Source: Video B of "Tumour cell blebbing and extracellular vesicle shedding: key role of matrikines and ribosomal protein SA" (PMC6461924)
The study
The authors add elastin degradation products (EDPs, soluble peptides made by hydrolysing purified bovine elastin) to cultured human cancer cells, mainly HT-1080 fibrosarcoma cells, and test what these matrix fragments do to cell shape, cell surface and secretion, and which receptor and signals are involved.

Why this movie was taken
It is the treated case of a pair; Video A shows a cell without EDPs. An HT-1080 cell stably expressing GFP-Hsp90 (green, reports the tagged chaperone Hsp90) is filmed live with 50 µg/mL EDPs. Imaging is by spinning disk confocal, 63x oil objective, z-steps of 0.5 µm, shown as a single-panel 3D view, apparently made in Imaris. Scale bar 20 µm. The printed clock runs from 0 to 5 min over 301 frames (about 1 s per frame); the methods instead give one stack about every 22 s for 20 min, so the true timing is unsure. The colour bar at lower right is labelled Time.

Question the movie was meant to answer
What do the shape and surface of a GFP-Hsp90 cell do over time in the presence of EDPs, and where is the GFP-Hsp90 signal?

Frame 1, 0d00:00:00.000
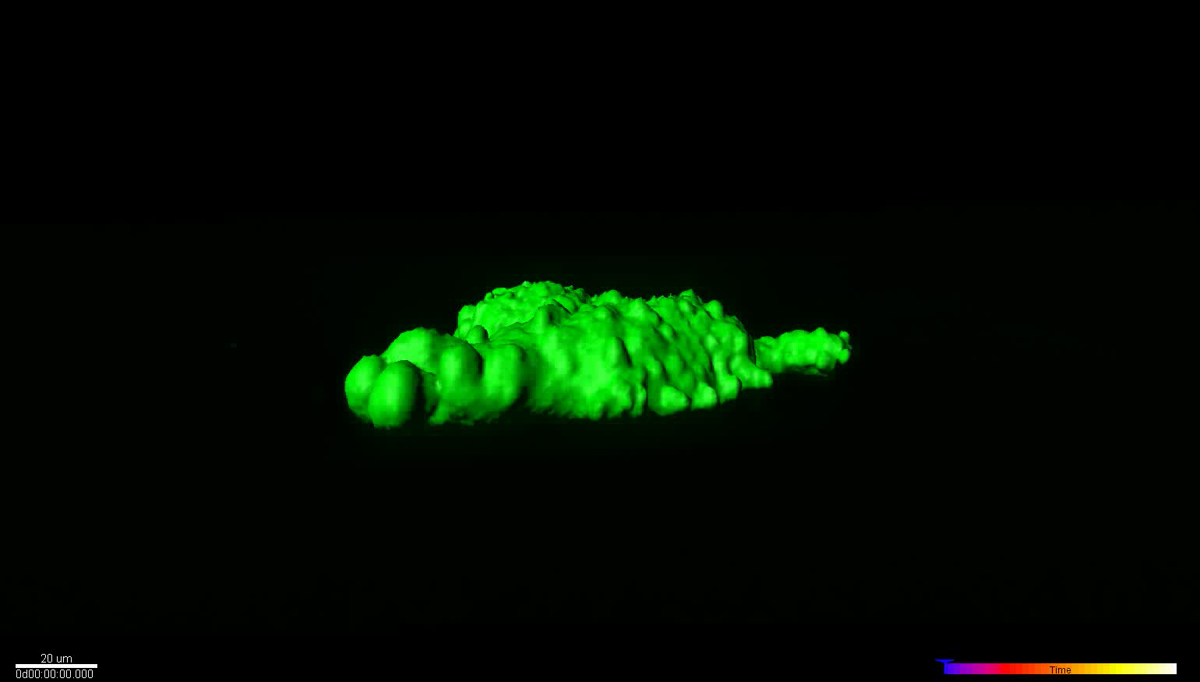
An HT-1080 fibrosarcoma cell pulls on its surroundings through a contractile actomyosin cortex tethered beneath the plasma membrane. Where membrane and cortex separate, or the cortex tears, internal pressure drives cytosol outward into a rounded bleb. In other blebbing cells, actin then reassembles under the bulge and myosin II retracts it, often within a minute or two. Hsp90 is an abundant, mainly cytosolic chaperone, so GFP-Hsp90 should follow cytosol into any protrusion, though tumour cells can also export Hsp90. Elastin peptides are known from other work to act through receptors such as the elastin receptor complex and integrin αvβ3 (PMC4777733); the experiment asks whether they alter this surface and where Hsp90 goes.

The cell is already strongly blebbed at clock zero: one end carries a cluster of large, smooth, rounded lobes, small knobs roughen the main body, and a narrow, knobbly extension leaves the opposite end. The large lobes probably mark local weakness in cortical attachment. The finely knobbed hump behind the body is probably a neighbour: a companion view of the same recording from above (Video 2) shows a second rough, blebbing cell joined to this one by a bridge. GFP-Hsp90 outlines lobes and body alike, consistent with cytosolic filling, but this opaque rendering cannot separate interior from membrane signal. Because the blebs are present from the start, this frame cannot show that EDPs caused them, or whether they are growing or retracting.

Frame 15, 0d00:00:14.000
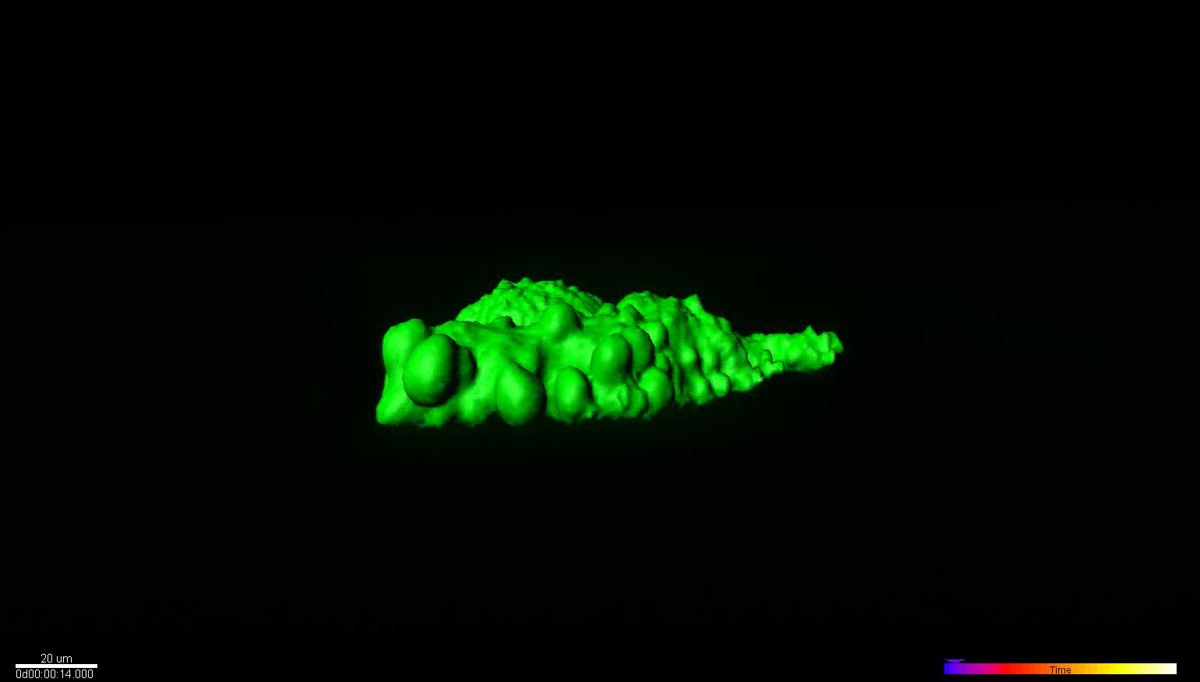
The cell's blebs are turning over: cytosol is being pushed out at new sites while older bulges are drawn back. The broad lobes behind the lobed tip flatten and merge into the body, as expected if a rebuilt cortex is contracting, though no actin or myosin is labelled here. New, smooth blebs arise first on the upper ridge, then low on the near flank, and finally farther along it toward the narrow extension. Weak cortical attachment therefore now seems to extend well beyond the lobed end, where the first frame suggested it was concentrated. Each bleb inflates within a few clock seconds, probably under pressure from the contracting body, but the uncertain timing prevents a true rate.

The two blebs at the tip persist, and one rounds up as the tip pulls inward by several micrometres. GFP-Hsp90 marks new blebs as soon as they appear, consistent with inflowing cytosol; no release is visible.

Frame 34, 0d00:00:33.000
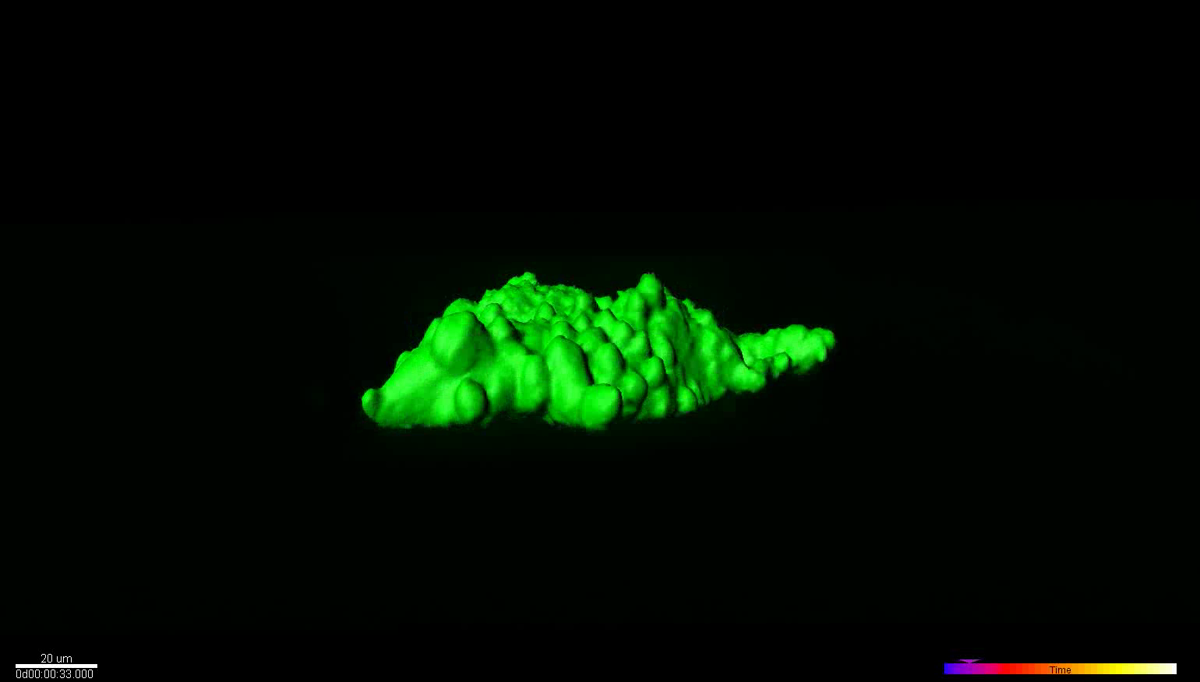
The cell now inflates blebs abruptly but takes them back slowly, a contrast that holds whatever the true clock rate. The large tip bleb shrinks and flattens gradually through the interval, while its neighbour merges into a sloping shoulder, probably as a rebuilt cortex draws them in. As these bulges subside, the base of the tip extends a few micrometres outward and carries a small knob, partly reversing the earlier inward pull; this could be adhesion-based spreading or another local bulge.

A new bleb swells beneath the tip bleb and persists. Farther along the flank, an older bleb shrinks late as a tall one appears beside it, and another rounded bulge then emerges at the tall bleb's base. Blebs in other cells can seed neighbours by tearing cortex at their margins, so weakness may be spreading locally here. GFP-Hsp90 fills each new bulge and no shed fragment is visible, though dilute secreted protein would be missed.

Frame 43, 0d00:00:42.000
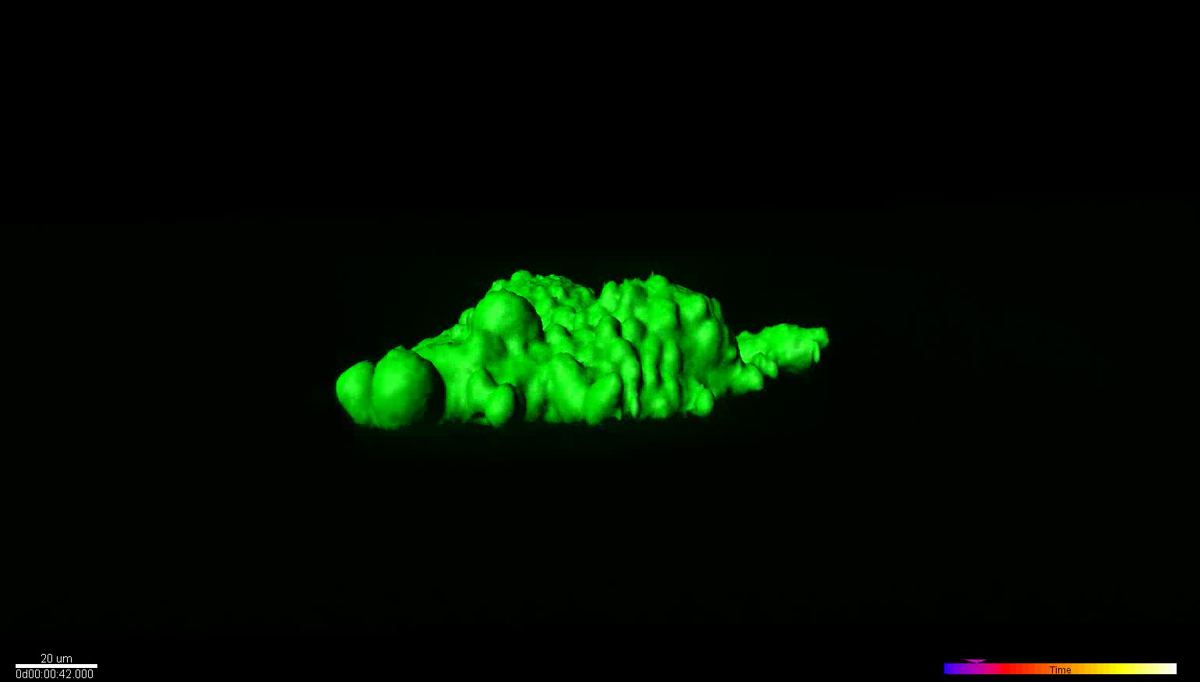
The cell throws out its largest blebs of this stretch at the tip, where pressure had probably been building. The tip base first draws inward by a few micrometres, its smooth slope carrying only the small knob. Two broad domes, one well over 10 µm wide, then replace that slope between clock 40 and 42 and push the cell edge outward by nearly 10 µm. This favours local cortical failure over the adhesion-based spreading I raised for the earlier extension. Nearby volumes look almost unchanged before this jump, so sampling may be coarser than the clock and the inflation speed is unresolved.

Before that, a large round bleb rises on the shoulder behind the subsiding older one, and the bleb beneath buds a second lobe at its margin, again suggesting spreading cortical weakness. The far flank's knobs narrow into upright ridges, possibly membrane folding as blebs retract. GFP-Hsp90 fills both domes, as inflowing cytosol would, and none visibly detach.

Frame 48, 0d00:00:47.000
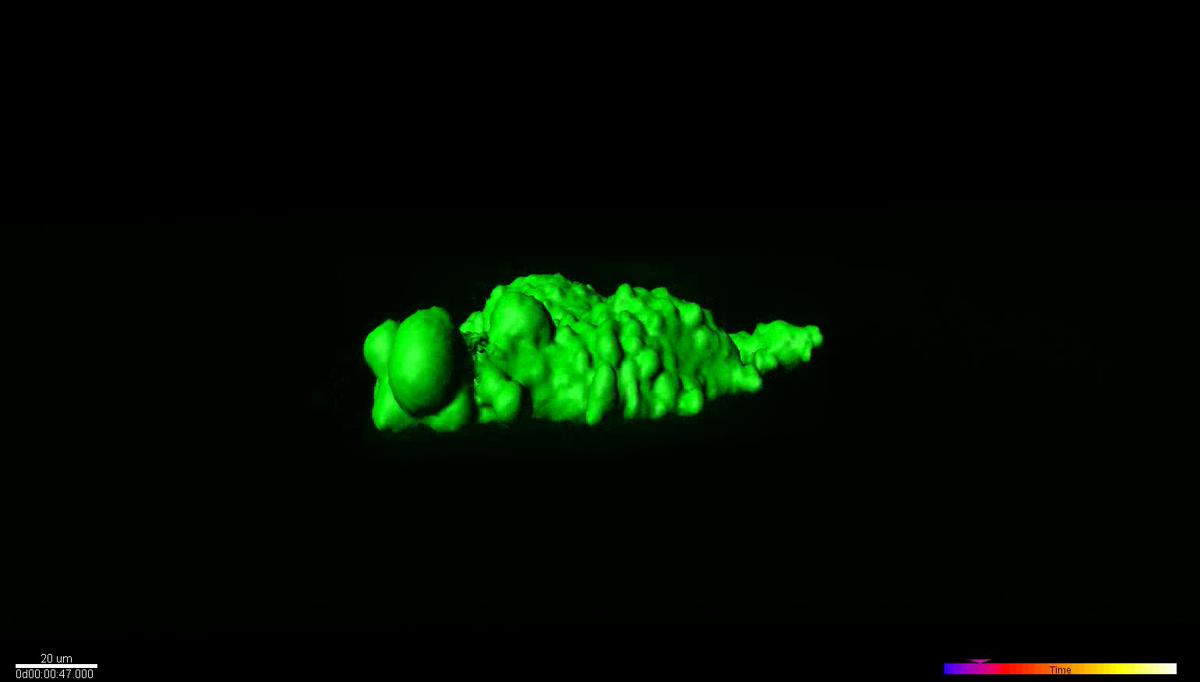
The cell keeps feeding its larger tip dome, then opens a new bleb at its base. This dome grows mainly upward, from about 20 to 26 µm tall, mostly by clock 44, and then nearly holds its size. So the burst at clock 42 was only the start of this inflation. By clock 47 a lobe emerges under the larger dome, facing the body. This order fits cortical tearing at the dome margin, with pressure finding the next weak site.

Both domes also ride upward and about 7 µm toward the body, and a footing comes into view beneath the smaller one. The footing's outer edge stands within a micrometre of where the tip met the substrate before the domes overhung it, and the rear end moves only about 1 µm. The domes therefore appear to move over a stationary foot; whole-cell contraction would not leave the foot in place. Rearward flow of cortex carrying the domes is one explanation, and swelling from below another.

Behind the domes, the smooth slope becomes a ragged, weakly rendered cleft. Cytosol may have drained from there into the tip, leaving a thin neck, but shadowing or low signal would look similar. The flank ridges break into shorter knobs, while the shoulder bleb persists. GFP-Hsp90 fills the domes and the new lobe; the cleft does not establish that they have detached.

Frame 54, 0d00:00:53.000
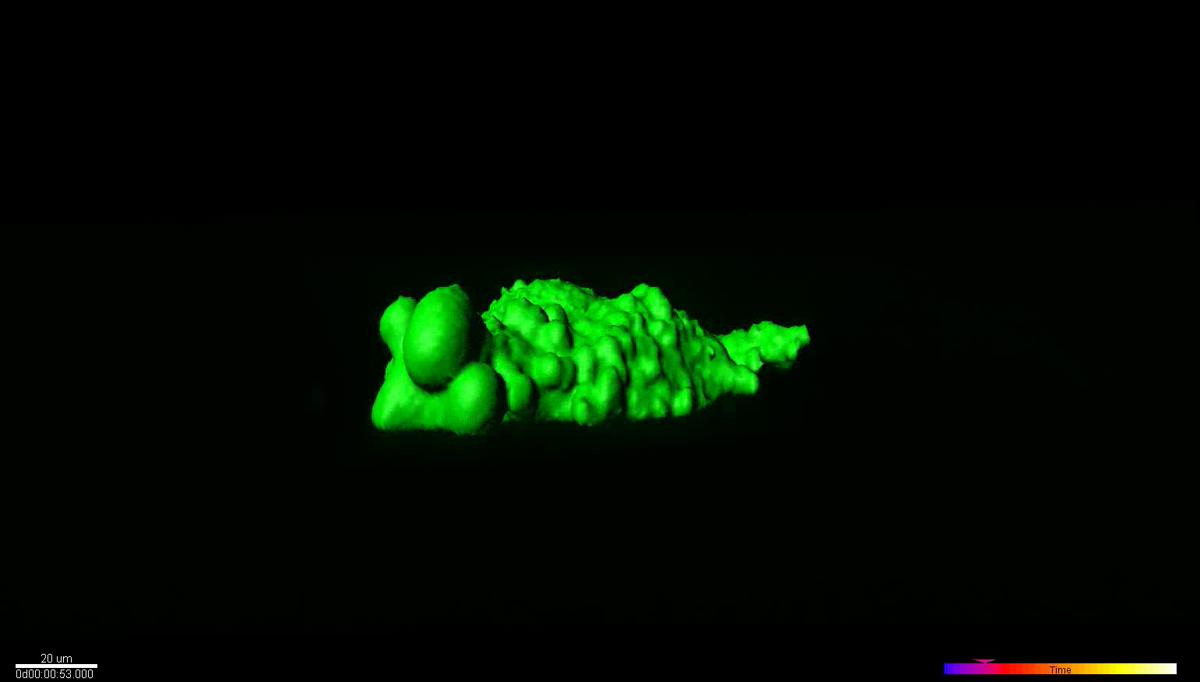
The cell is relieving pressure through its newest weak spot, then bringing the surface back under control elsewhere. The lobe at the base of the larger dome, facing the body, swells to about 10 µm across, mostly by clock 49, and then barely grows. Its rounded profile and rapid fill followed by a plateau fit cytosol inflating detached membrane until pressure or membrane supply limits it. The larger dome keeps its size but rides several micrometres higher, while the footing beneath its smaller neighbour joins the new lobe in a broad, smooth base shared by all three bulges.

On the body, the big shoulder bleb flattens and breaks up into smaller knobs, probably as a rebuilt cortex contracts unevenly. From about clock 50, small new blebs open beside and below it, and one rises on the ridge. The rear end draws in by about 3–4 µm while the foot stays in place, so the shortening comes from the rear.

The ragged cleft persists, with dim signal in its depth; neither a thin neck nor separation of the tip is established. GFP-Hsp90 fills the new blebs, without visible release.

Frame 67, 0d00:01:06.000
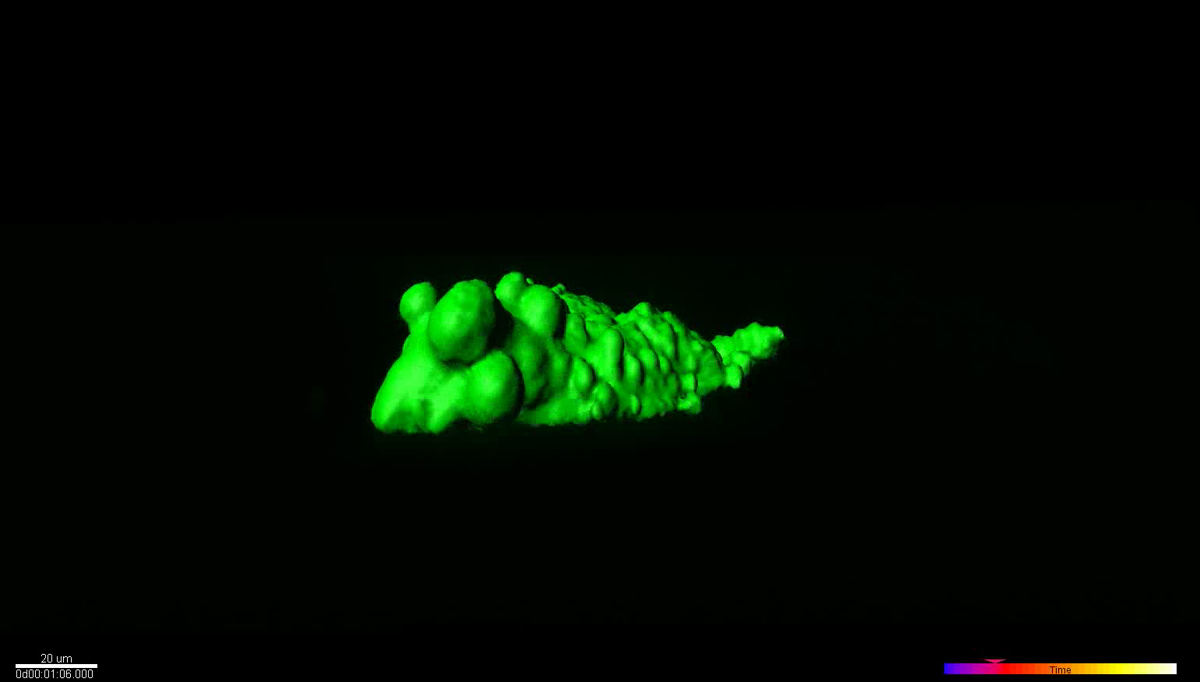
The cell is now drawing back its largest bleb while pressure finds an outlet across the cleft. The larger tip dome shortens gradually from about 25 to 20 µm, and its smaller neighbour becomes a narrow-based knob; a rebuilt cortex is probably contracting both. The base lobe facing the body holds its size, and the shared base rises into a broader slope, so some cytosol may be redistributing within the tip rather than returning to the body.

At the body's edge beside the cleft, a small bleb appears around clock 60, and by 62 two rounded blebs stand there, one about 10 µm across. They persist as the lower flank nearby smooths and the upright ridges break up. The cleft narrows with signal across its depth, which weakens the thin-neck idea without excluding it.

The narrow extension draws in steadily by about 6 µm while the tip's outer edge holds. This is real rear retraction, and it fits a tip anchored to the substrate, although no adhesions are labelled. GFP-Hsp90 fills the new blebs; none visibly detach.

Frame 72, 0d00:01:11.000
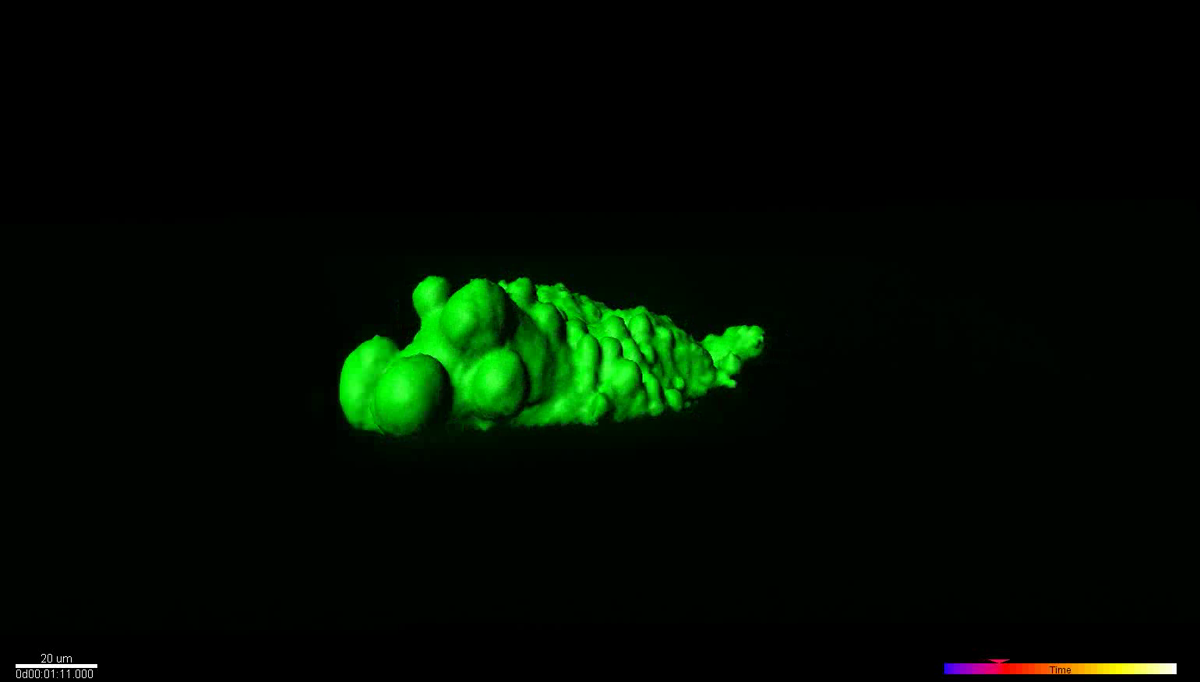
The cell vents pressure through the tip's outer slope, where the previous note suspected cytosol was collecting. At clock 67 a smooth bleb about 19 µm across replaces much of that slope, then barely changes through clock 70. At clock 71 a second large bleb appears at its outer margin, pushing the cell edge out by about 7 µm. This order again fits cortex tearing beside an existing bleb. Each arrives in one step near full size, so inflation is too fast for the sampling to resolve.

Meanwhile the narrow extension draws in about 5 µm further, and the larger dome and the two blebs at the body's cleft edge shrink. In other blebbing cells, inflation at the front goes with retraction of the back as the cell keeps its volume (PMC9337749), so rear contraction probably helps drive cytosol forward here. The outward edge movement is bleb growth, not evidence of adhesion or anchoring. Along the flank, several ridges break into rounded knobs.

GFP-Hsp90 fills both new blebs from their first appearance, consistent with cytosolic flow; neither visibly detaches.

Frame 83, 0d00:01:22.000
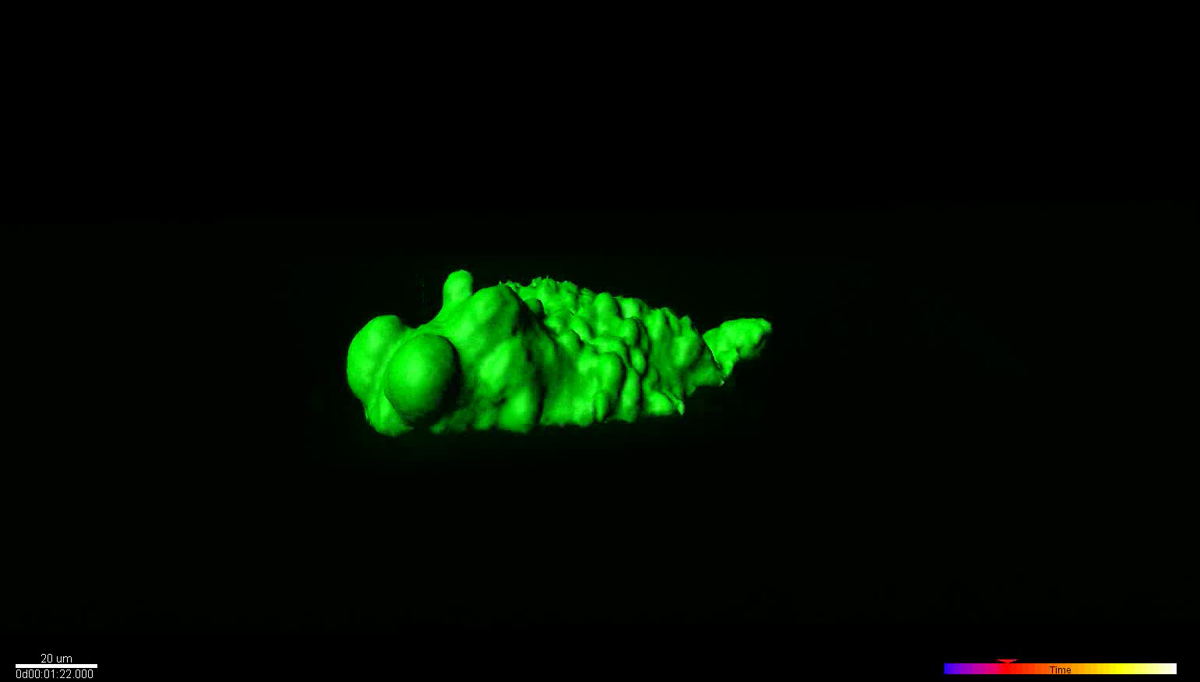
The cell is now mainly in the recovery phase, pulling older blebs in while the newest pair at the tip holds. The larger dome and the base lobe facing the body lose their rounded outlines gradually. The base lobe becomes uneven before it flattens, and by clock 82 both have sunk into a broad slope that runs onto the body. Crumpling before flattening fits a reassembled cortex contracting under excess membrane. The smooth filling of the cleft further weakens the thin-neck idea.

A new lobe about 9 µm across appears low on that slope only at clock 82, so retraction may be squeezing cytosol toward a nearby weak spot. The near outer bleb keeps roughly its size but rides about 4 µm higher from clock 75, with a tapered footing beneath it; its base may be swelling.

The narrow extension stops shortening and smooths into a thicker lobe, so rear retraction has paused. GFP-Hsp90 remains in the flattened regions and the new lobe, with no visible shedding.

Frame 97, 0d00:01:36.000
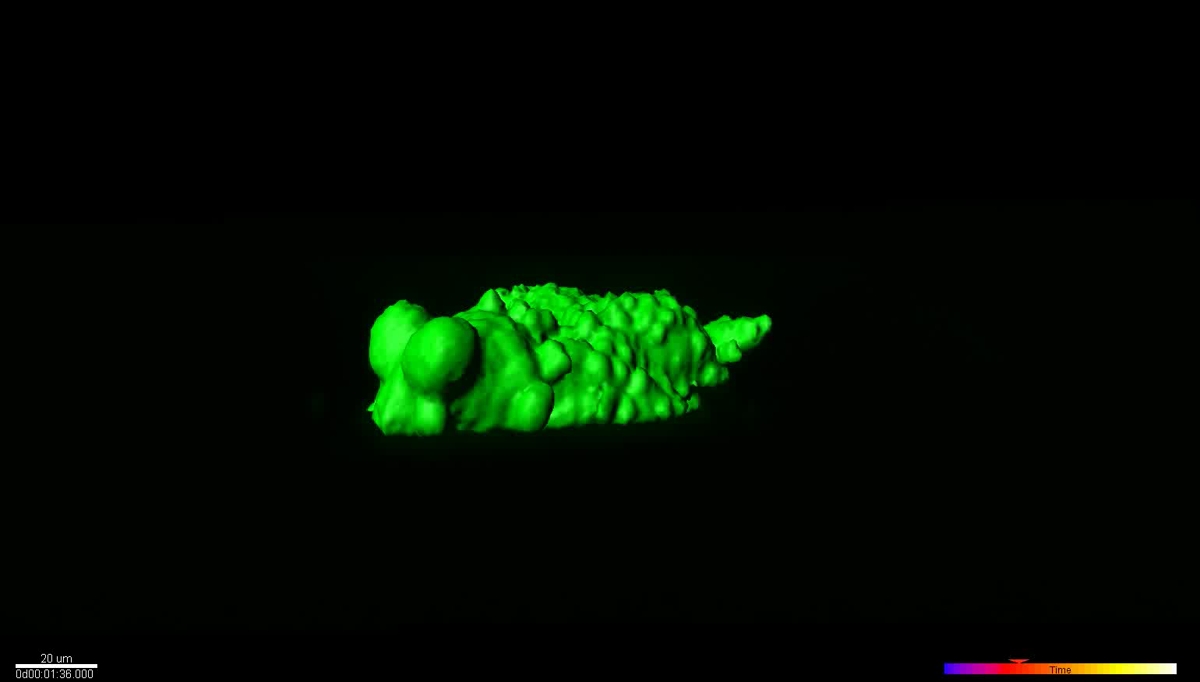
The cell is drawing its two outer tip blebs back over a footing that stays put, while small new outlets open lower down and along the body. Both blebs ride about 3–5 µm higher, and the far one's outer edge pulls in by about 5 µm. The near one rounds up without losing much size. At clock 91 a lobe about 8 µm wide swells directly beneath the near bleb and persists, supporting the earlier guess that its base was filling. The stationary footing could be substrate-attached, but no adhesions are labelled.

The broad slope smooths and sinks, and the former dome's knob shrinks to a small cone, consistent with continued cortical contraction. The low lobe on the slope instead stays rounded. On the adjoining flank, a bleb rises by clock 84; by clock 88 another buds between it and the slope and enlarges, again fitting local spread of cortical weakness.

The narrow extension's end holds. GFP-Hsp90 fills every new bleb; one isolated speck above the ridge at clock 94 is too fleeting to show release.

